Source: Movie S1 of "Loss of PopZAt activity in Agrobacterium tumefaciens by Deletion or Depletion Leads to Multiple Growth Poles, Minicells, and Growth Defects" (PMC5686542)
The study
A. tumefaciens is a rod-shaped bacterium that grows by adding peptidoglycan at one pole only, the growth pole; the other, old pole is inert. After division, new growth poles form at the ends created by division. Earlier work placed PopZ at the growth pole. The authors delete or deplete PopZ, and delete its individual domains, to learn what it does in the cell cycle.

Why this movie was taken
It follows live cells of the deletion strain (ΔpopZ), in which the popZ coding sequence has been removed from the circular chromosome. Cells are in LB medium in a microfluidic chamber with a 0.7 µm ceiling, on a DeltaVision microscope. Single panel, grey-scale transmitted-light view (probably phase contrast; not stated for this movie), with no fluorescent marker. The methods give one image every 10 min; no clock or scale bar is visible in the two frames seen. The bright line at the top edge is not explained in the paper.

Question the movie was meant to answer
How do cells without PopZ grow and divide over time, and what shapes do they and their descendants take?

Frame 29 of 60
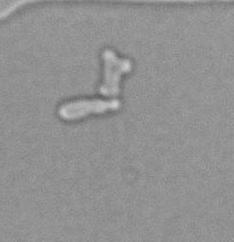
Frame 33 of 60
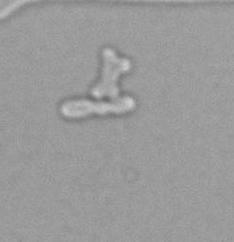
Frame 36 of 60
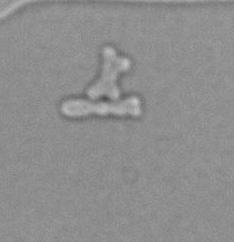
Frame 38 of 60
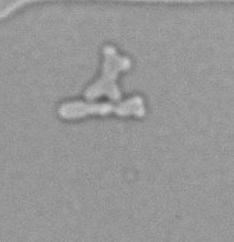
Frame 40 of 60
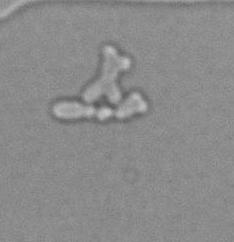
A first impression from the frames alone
Cells born carrying a fork split their next growth pole sooner than unforked cells. Seen: counted from each cell's own septation, the two cells that inherited a fork show a flared or two-cornered new pole early. The branched daughter does so about 8-10 frames after frame 21, and the forked cell about 6-8 frames after frame 40. The unforked cells take longer: the old-pole daughter about 15 frames (21 to 36) and the middle piece about 17-20 frames (40-43 to 60). The founder took at least 15 frames from the start of filming. Inference: the defect may have a memory. Fork-bearing cells may inherit more wall synthase, a wider division-made end, or leftover polar factors that overload the new pole. The notes record each split but do not compare delay with inheritance. It rests on five poles in one lineage, and onset is judged by eye.

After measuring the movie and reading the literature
Inherited forks do not reliably predict early splitting
In bacteria without PopZ, the daughter born with a forked end split its new growing tip first in 3 of 4 divisions that could be compared, but in the fourth the unforked sister split first, so these few cells neither establish nor rule out that an inherited fork hastens the next split.

What cannot be tested comes first: no polar protein is labelled, and too few cells are born in view, so neither a memory of forks nor its cause can be established from these movies.

Agrobacterium grows from one pole, and cells lacking PopZ widen and split that pole. The first reader noticed that in Movie 1 cells born with a fork split their next pole sooner than unforked relatives.

In Movie 1 this is so. Two sisters share a septum at frames 21-22 and have near-equal area (517 and 531 px2). The fork-bearing sister's new tip broadens at 27-28; the unforked sister's becomes two-cornered at 35-36: about 30-35 against 70 min by the Fig 3A clock. At the next division the forked cell shows corners after about 6-9 frames (by eye) and the small middle piece after about 19-20. The left piece does not split but hardly grows.

Movie S3, a PopZ-depleted strain, gives two more divisions. At file frame 15 the order is reversed. The daughter with a smooth round old pole splits first: its tip width ratio rises from 0.99 to 1.61 by frame 21 and 2.58 by 23, with two prongs plain to see. Its forked sister, of similar area, broadens to a T only at about 29-33. The shared septum rules out a timing error. At frame 39 the order is again that of Movie 1 (by eye).

So the forked daughter was first in 3 of 4 divisions, a result chance gives about 31% of the time, and the two divisions measured on both sides disagree. In Movie S2, two fork-bearing cells keep a single new tip for about 20 frames, again against a strict rule.

Width of the division-made end is not a full answer: the broader daughter led in 2 of 4 divisions, and in the other 2 the ends were about equal. Size does not explain the two measured pairs. Contact between sisters is not excluded.

I conclude that delay varies between poles and an inherited fork does not reliably predict it; a weak tendency remains possible. S3 is a depletion rather than a deletion, though the authors report the same phenotype. The paper describes and arrows each split and PMC5553026 reports pole splitting in another deletion; neither compares delay with fork inheritance in the passages read. The companion deletion study could not be found.

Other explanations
1. Fork memory as a tendency through inherited synthase or polar factors (about 15%). For: 3 of 4 divisions. Against: 1 of 4 reversed; 2 slow fork-bearing cells in S2. Mechanism untested: no marker.
2. Width of the division-made end (about 15% as the main cause). For: the broader daughter splits first in 2 of 4 divisions (Movie 1 first pair about 12 against 9 px behind the tip; S3 first pair 15 against 10 px). Against: in the other 2 of 4 the ends are about equal yet delays differ (Movie 1 forked cell cap 9.3 px against middle piece 9.2 px, first clean mask at 46; S3 second pair 14.7 against 14.9 px). Even in the first Movie 1 pair the tip caps themselves are equal (10.6 and 11.0 px at frame 22); only the region behind differs. Post hoc.
3. Crowding or contact, as a contributor (not excluded). For: the branched daughter flares at 27-28 as its sister's tip slides past; the forked cell lies against neighbours; S3 tips abut. Against: the founder and old-pole daughter split with free tips.
4. Cell size or vigour, as a contributor. For: the slowest splitter is the minute middle piece (207 px2), and the left piece hardly grows. Against: both measured sister pairs have near-equal area at birth and still differ.
5. Measurement artefact (under 5% for the Movie 1 first pair): no repeated frames, and the 7-frame gap exceeds a 1-2 frame onset error.

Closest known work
PMC5686542 (source, opened in passages): same movies; reports repeated widening and splitting of growth poles without PopZ; no comparison by inheritance in the passages read.
PMC5553026 (nearest other paper, passages read): independent ΔpopZ strain; Y-forms arise by growth pole splitting in time-lapse; no comparison by inheritance in the passages read.
Left as new: only the tally of delays by fork inheritance, 3 of 4 divisions, which is too small to establish a rule.
Not opened: PMC4907119 (PodJ loss, not in the open collection); the companion ΔpopZ study cited as reference 23 by PMC5553026 was not found, so its movies or lineage data are unchecked; PMC8262873 seen only as an abstract.

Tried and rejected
PCA axis for the S3 upper cell failed once the tip branched; a fixed axis replaced it, with frame 27 discarded because the region of interest clips the prongs. Automated widths for the second S3 pair after frame 45 and for the Movie 1 forked cell after 46 were spoiled by merged or cropped masks, so those onsets are by eye; the forked cell's ratio also rose to 1.28-1.53 at 44-45 and fell below 1 at 46-47, so its automated onset is unstable. The Movie 1 middle piece is merged in the mask at 41-45. The Movie 1 leg cut off at about 47 was left out: it touches a neighbour and its fork status at birth is ambiguous; if counted as unforked, its corners by about 54 would be a further case against the rule. End width as a full explanation was rejected (2 of 4). A search for lineage memory of branching gave nothing relevant.

